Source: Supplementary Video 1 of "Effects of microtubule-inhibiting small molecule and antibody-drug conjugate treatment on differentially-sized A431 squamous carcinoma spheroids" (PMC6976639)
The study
The authors culture A431 human squamous carcinoma cells in three dimensions from different starting cell numbers, follow them by automated live imaging, and later test a microtubule-inhibiting small molecule and an antibody-drug conjugate on them.

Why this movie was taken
It belongs to the description of the cultures before any drug is used. A defined number of cells was placed in a round-bottom, ultra-low-attachment well of a 96-well plate and centrifuged. This well appears to be untreated; its seeding number is not stated with the file (the study used 200 to 25600 cells per well). The cells stably express mKate2, a nuclear red fluorescent protein, shown in red over a grey transmitted-light (phase) image. Single panel, Incucyte Zoom, one field per well, 1.70 x 1.27 mm; scale bar 300 µm. The printed clock runs from day 0, 0:00 to day 7, 21:00, about one frame per hour.

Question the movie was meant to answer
How do the arrangement, outline and size of the cell population change, if at all, over the days after plating?

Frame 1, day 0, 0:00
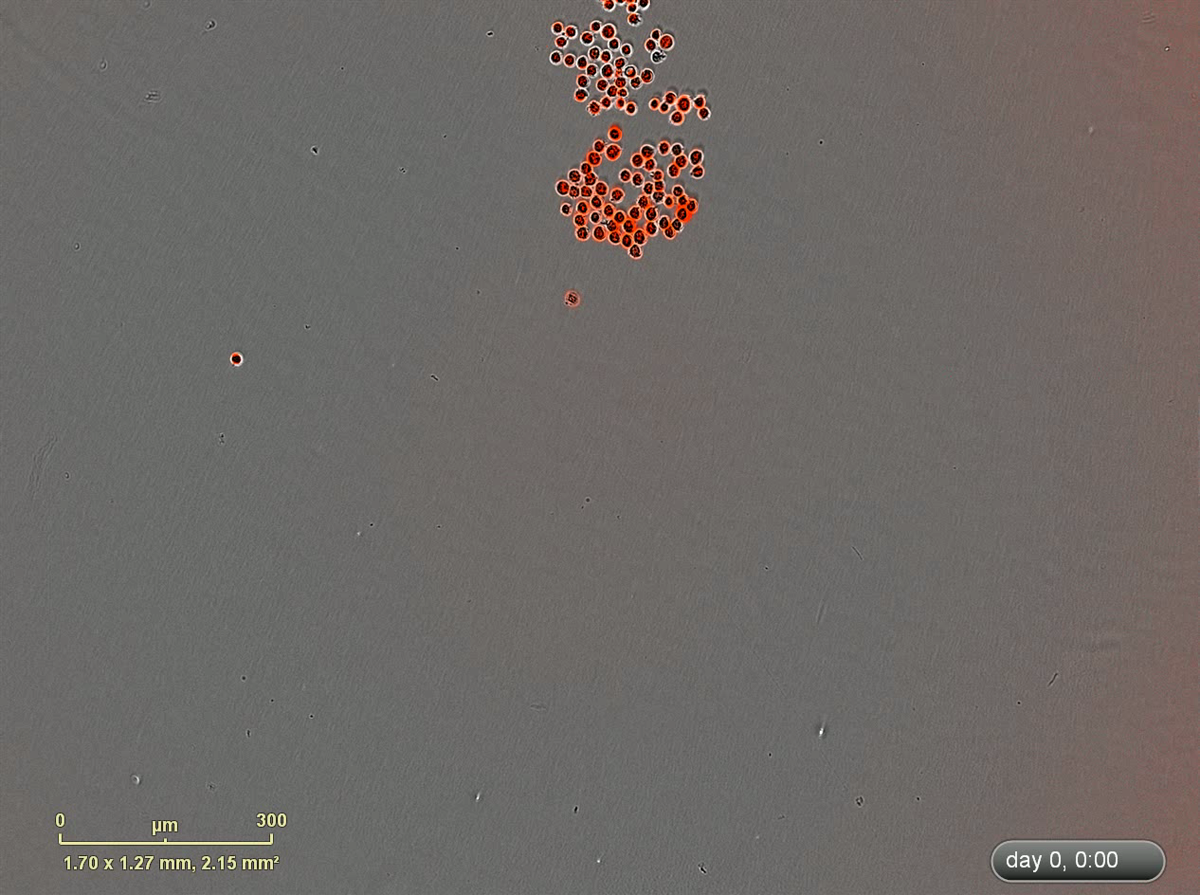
A431 cells are epithelial, squamous carcinoma cells that carry E-cadherin and overexpress EGFR. Denied a surface to grip by the ultra-low-attachment coating, they can bind only to one another. In such wells, epithelial cells usually stick through cadherins, tighten their contacts by actomyosin contraction, and then grow by division. Centrifugation into the round bottom simply brings them within reach. The movie asks whether these untreated cells turn from a scattered deposit into one cohesive body, and how its outline and size then change. Nuclear mKate2 marks the cells and gives a rough readout of living mass.

At the start the cells are neighbours but not yet a tissue. Each is a separate sphere roughly 20 µm across with its own bright phase rim, as expected for detached cells with little spreading or shared membrane. They lie in loose patches about 200 µm wide, with open gaps inside and between them, probably placed there by settling and spinning rather than by adhesion. Two cells sit alone; the one nearer the patches is faint and grainy, perhaps damaged or out of focus. Roughly a hundred cells are visible, consistent with a low seeding number, though the upper patch continues outside the field.

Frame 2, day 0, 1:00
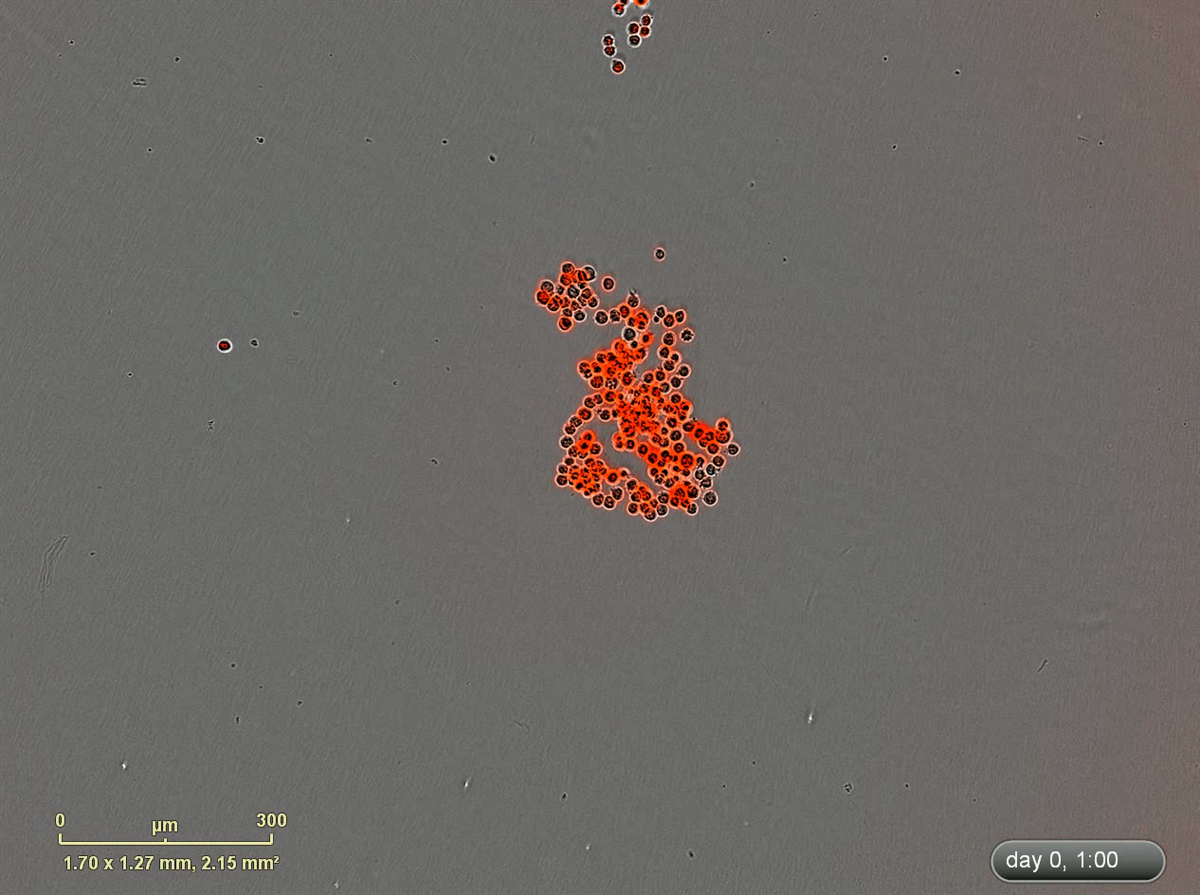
The cells are being gathered at the well bottom, and separate patches now meet as one lacy raft about 350 µm long. The main group lies roughly 350 µm from its former site after one hour, several times faster than epithelial cells usually crawl, and this coating gives them little grip. They were therefore probably carried passively, sliding down the curved well or drifting with the medium. The distant lone cell stayed put relative to the plate.

Cell number in view rises to roughly 150 or more, too fast for division; most newcomers must have come from beyond the field, so the earlier count of about a hundred underestimated the population. Higher mKate2 signal in the middle fits cells overlapping in depth rather than growth. The raft encloses open gaps, and its edge cells are still round with separate rims. First cadherin bonds may be forming, but nothing yet shows contractile compaction.

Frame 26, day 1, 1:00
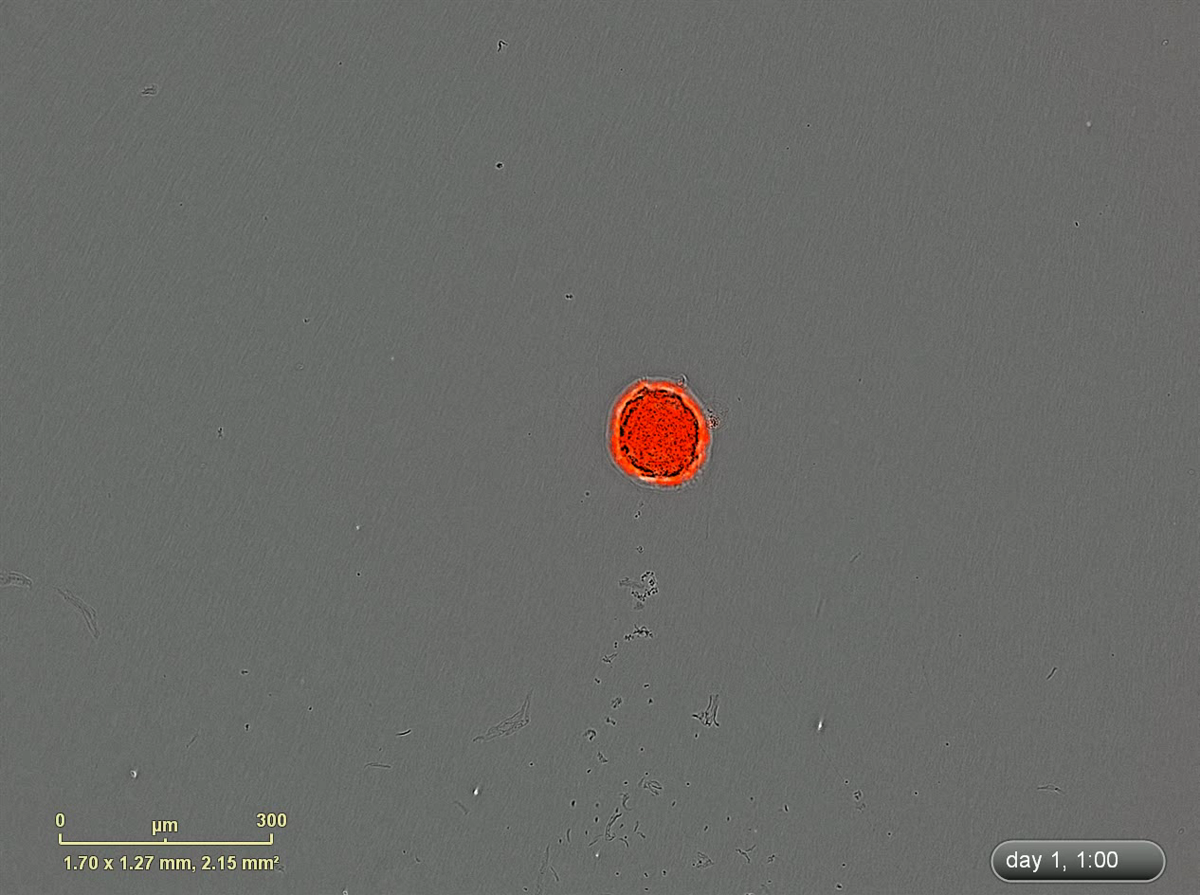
The A431 cells have become one cohesive spheroid, and the tightening came early: within about four hours the lacy raft closed its gaps and drew in to a lumpy body roughly 105 by 130 µm. Such fast loss of projected area points to active compaction, probably cadherin contacts reinforced by actomyosin tension, with cells also piling up in depth. A straggling group beside the raft at 2:00–3:00 has merged with it by 4:00.

Over the next twenty hours the spheroid rounds up, as a cohesive tissue does under surface tension. Its rim smooths into a continuous phase-bright band and separate cell outlines are lost, suggesting sealed, flattened outer contacts. It also widens steadily from about 118 to 147 µm; proliferation probably contributes, though depth is unseen and some flattening could add width.

The distant lone cell gives direct evidence that cells cycle: it elongates at 8:00 and is a two-lobed doublet by 9:00–10:00, each lobe carrying mKate2, so it has probably divided. Recruitment continues too. Between 13:00 and 14:00 the doublet travels about 320 µm toward the spheroid while another single cell appears next to it, and both are gone by 15:00, so they probably joined. Such a jump suits a passive slide down the well. A few small bodies cling to the rim, perhaps shed or dying cells.

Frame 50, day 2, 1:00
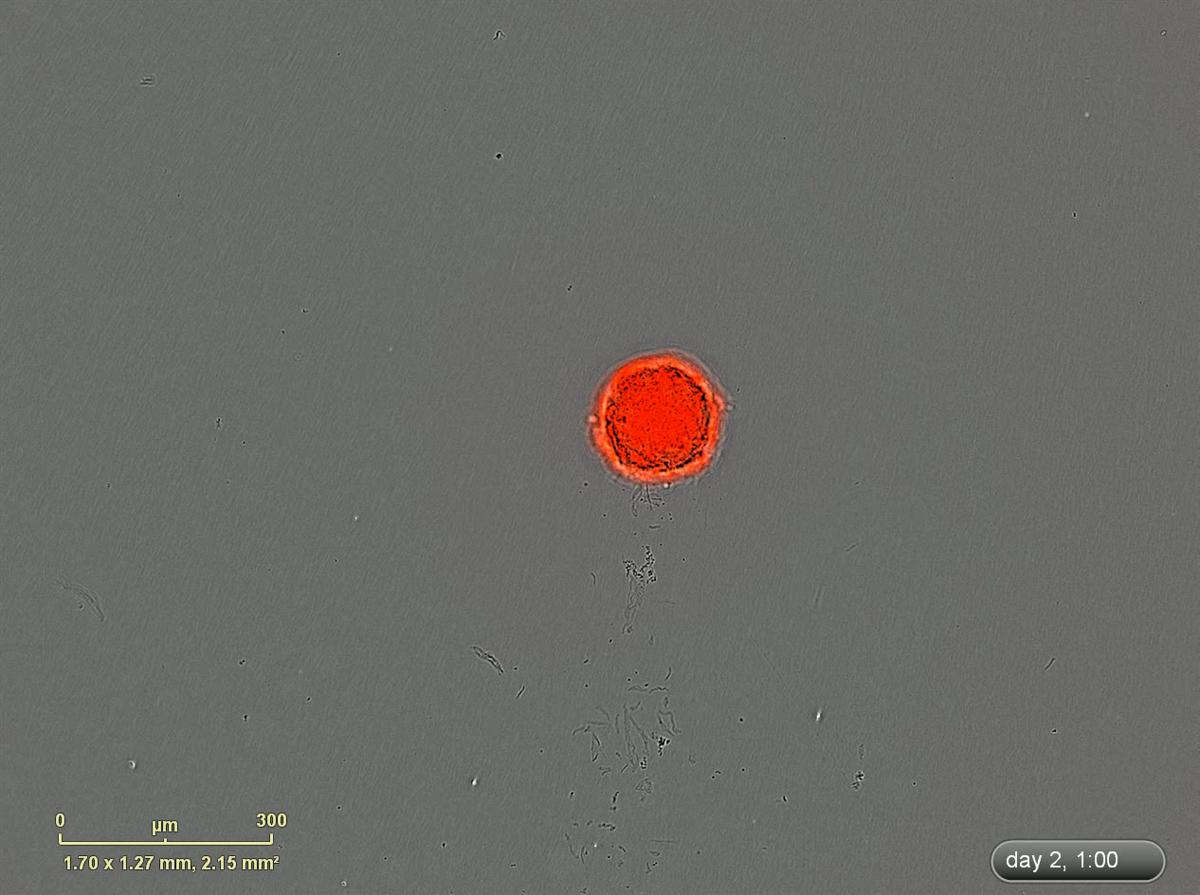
The spheroid is now in steady growth. Its diameter rises gradually from about 147 to 186 µm over the day, with no second compaction step. Projected area grows about 1.6-fold, which for a near-sphere means volume doubles. That fits most A431 cells dividing about once a day, and no free cells are seen joining, so proliferation gains support over recruitment. Flattening could still add some width, since height is unseen. mKate2 stays strong across the whole disc, with no dim centre, though signal summed through depth could hide an early core of stressed cells.

The spheroid also spins as one body. From 2:00 to 10:00 its pointed end and rim bodies travel together by roughly 200° clockwise, including about 100° in the two hours to 4:00, while the centre stays near the same place on the plate. It then rocks back and forth in steps of about 10–35°. Such unity shows that the cells already hold each other more firmly than they hold the well; flow, handling or coordinated crawling could drive it.

The bulge at 15:00–22:00 keeps its neighbouring rim bodies as it shifts, so it is probably a real lobe on a turning body. It is gone by 23:00, through relaxation or by rolling out of profile. A few small round bodies remain at the rim, possibly shed or dying cells, but losses look minor beside growth.

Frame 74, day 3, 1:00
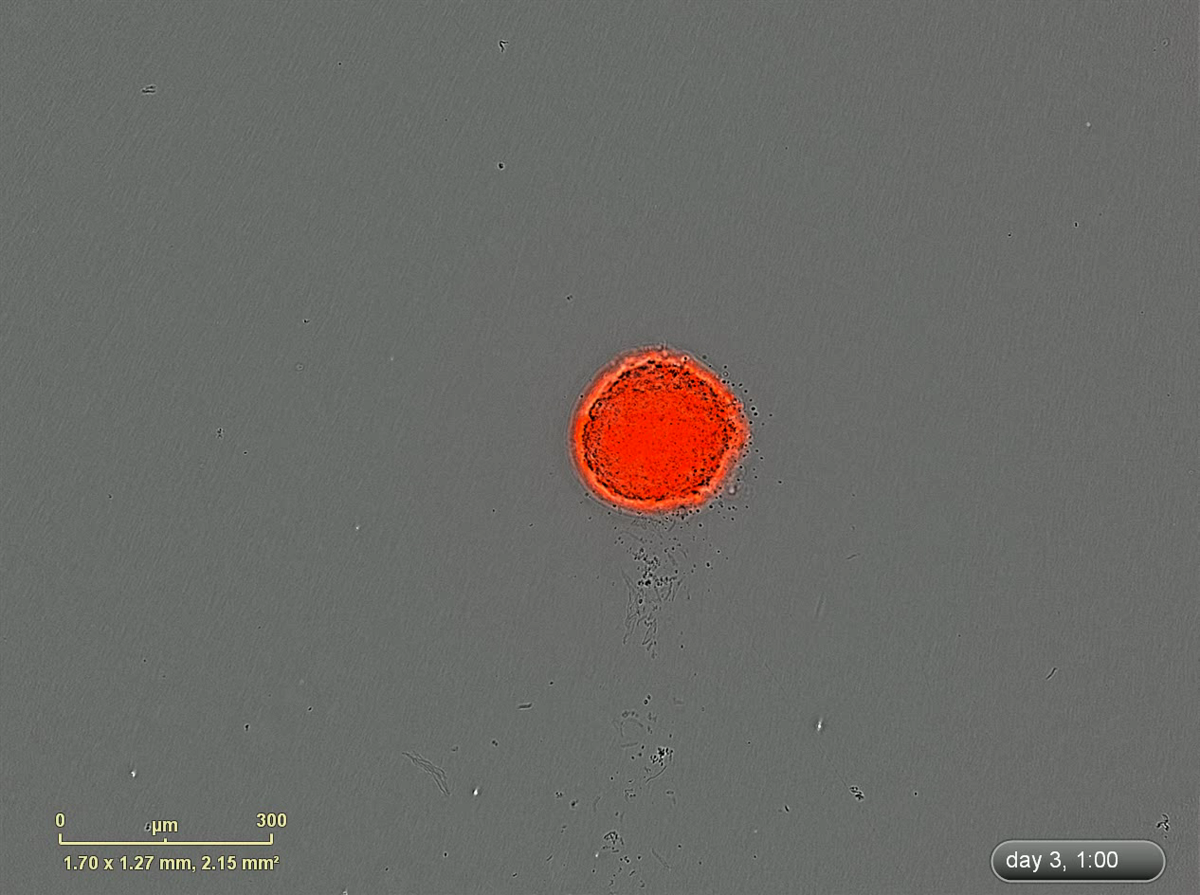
The spheroid keeps growing at the same pace. It widens from about 186 to 237 µm, enlarging its projected area about 1.6-fold. If its height scales with width, volume has again doubled in a day, so most A431 cells are probably still cycling, with no sign yet of slowing. mKate2 fills the disc and is densest centrally, as expected from a thicker stack of nuclei. In other spheroids oxygen and nutrient limits begin to matter near this radius, but this projection cannot rule out a small quiescent or dying core.

The spheroid makes a long, one-way spin. From 5:00 to 16:00 its outline and rim bodies turn together by about 235–255° counterclockwise, opposite to the main turn of the previous day, then rock by only about 10–15° either way until 20:00. The slight bulges turn with the body, so they are lasting features of a cohesive tissue. Just before, between 3:00 and 5:00, the profile changes from round to oval and widens by about 10 µm, which may be a tilt that shows another face.

Surface turnover is more evident. Clear, bleb-like bodies appear at the rim around 9:00, and from about 20:00 many fine granules without visible mKate2 scatter beside one flank. They are probably fragments of cells that died at the surface, though a granule pile already lies on the floor nearby, so debris swept in is also possible.

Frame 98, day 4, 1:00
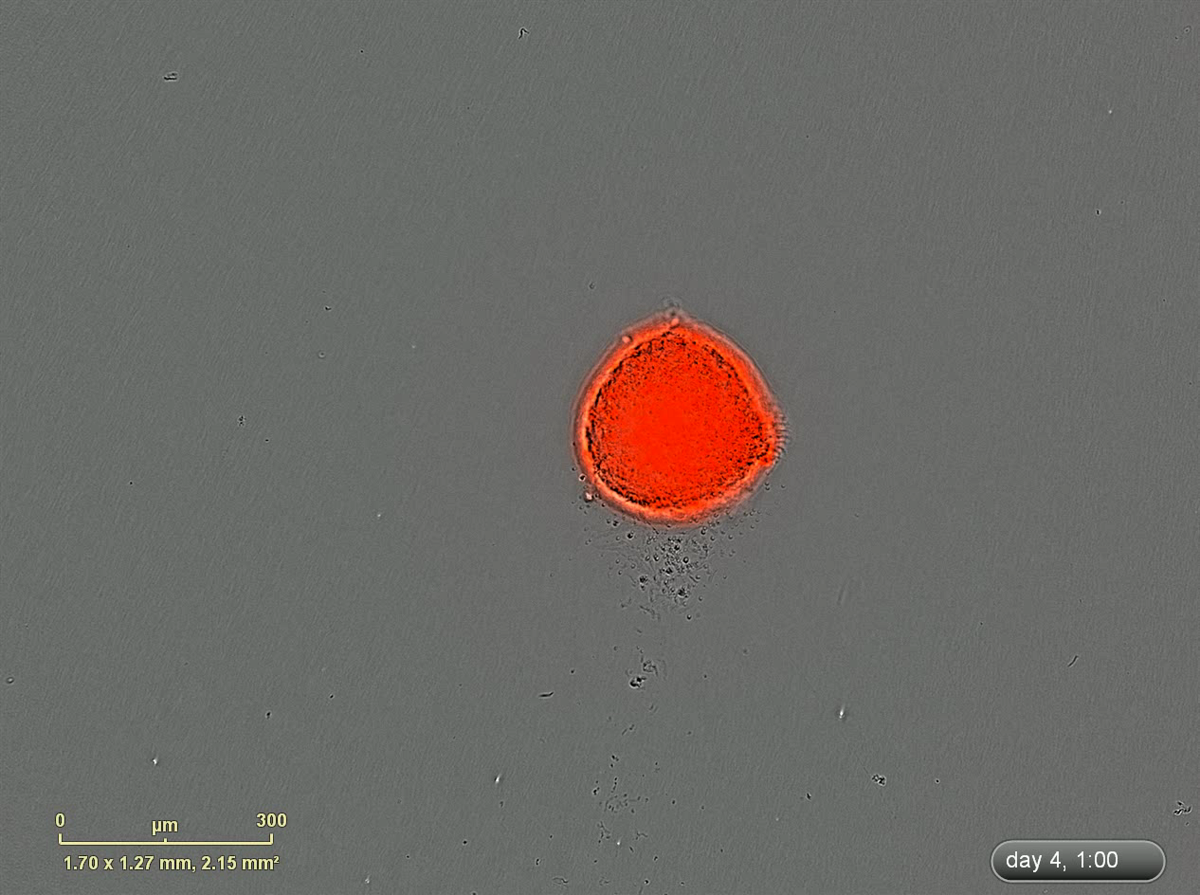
The A431 spheroid is still gaining mass, without a new burst of compaction. Its average diameter climbs steadily from about 237 to 285 µm, and projected area grows roughly 1.45-fold. If depth scales with width, volume rises about 1.7-fold, so division still outpaces loss, but more slowly than the doublings of the two previous days. The gentler slope runs through the whole day, so it is unlikely to be measurement error. mKate2 stays strong throughout, though the signal is close to saturation in the middle, so a stressed core remains possible.

The spheroid becomes a rounded polygon rather than a smoother ball, and it turns both ways as one body. Between 5:00 and 10:00 it spins roughly 70–100° one way, carrying its corners and the small clear bodies on them; from 13:00 to 1:00 it turns back by about 80°. The corners keep their spacing through both turns, so they belong to the tissue, probably created by uneven growth or tension. The reversal fits irregular pushing by flow or handling more easily than steady coordinated crawling, though crawling spheroids can also change direction.

The granules along one side of the rim thin out, while a trail persists on the well floor nearby. That trail may be partly settled debris, so the earlier attribution to surface death is less certain.

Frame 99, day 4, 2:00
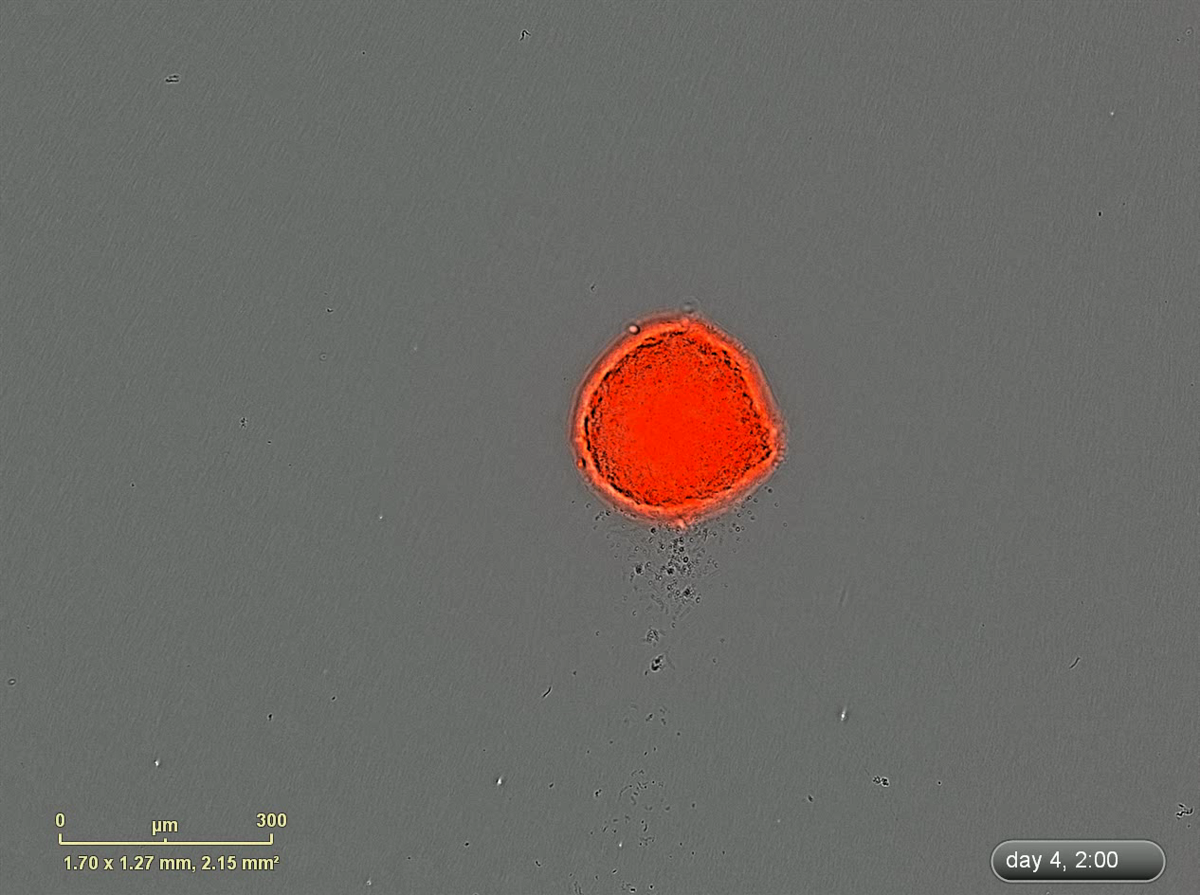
The A431 spheroid is turning slightly as one body; one hour is too short to resolve growth. Its width stays near 290 µm and mKate2 still fills the disc, so neither compaction nor loss of mass is evident. The small bodies on its rim and the blunt corner nearest them all shift the same way around the edge by about 6–8°, or 15–20 µm. Such equal steps show whole-body rotation, probably a passive roll of a loosely held spheroid, continuing the direction of the past hours; no local remodelling is needed to explain them. One rim body now projects further and a small knob appears on the debris-facing side; extrusion or rotation into profile could explain either.

Two debris clumps in the trail move up to about 50 µm toward the spheroid, while most nearby granules hold position. Some debris is therefore probably drifting down the curved well toward the cells, which further weakens the earlier reading of these granules as freshly shed fragments.

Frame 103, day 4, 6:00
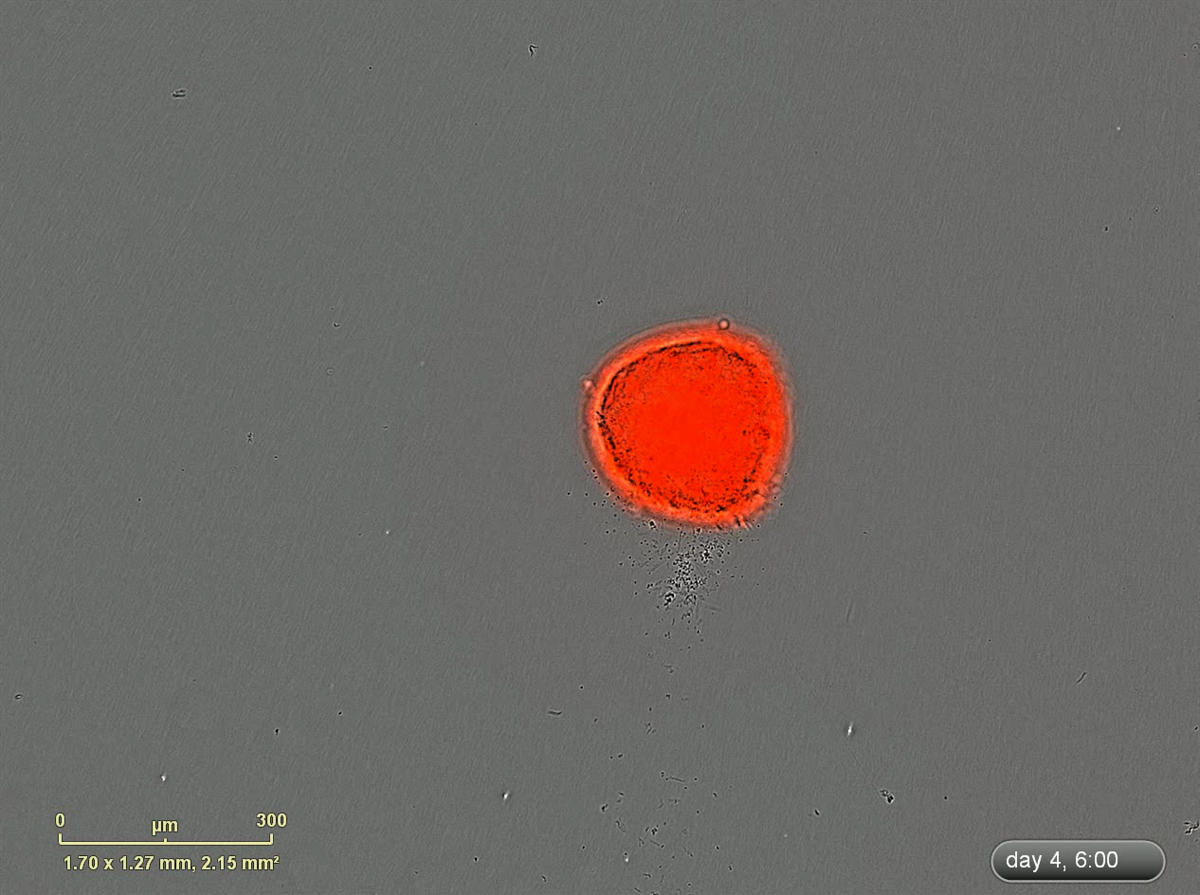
The A431 spheroid is turning in place as one body, without measurable growth. Two rim bodies and the blunt corner each travel about 45° around the edge in the same direction, roughly 115 µm of arc in four hours, while the centre barely moves relative to the plate. Such matching angles strongly favour rotation over local remodelling. The earlier "roll" is better described as a spin about a near-vertical axis. Plate handling or medium flow could drive it; in other epithelial spheroids, coordinated crawling can also do so, and this view cannot separate the two.

Width stays near 295–300 µm and mKate2 still fills the disc, as expected when daily growth is only about 20% in width. The broad haze at 3:00 and 5:00 is focus loss, not swelling or dispersal.

The debris clumps from the trail have probably joined the denser pile beside the rim, supporting drift down the well, although some shedding remains possible.

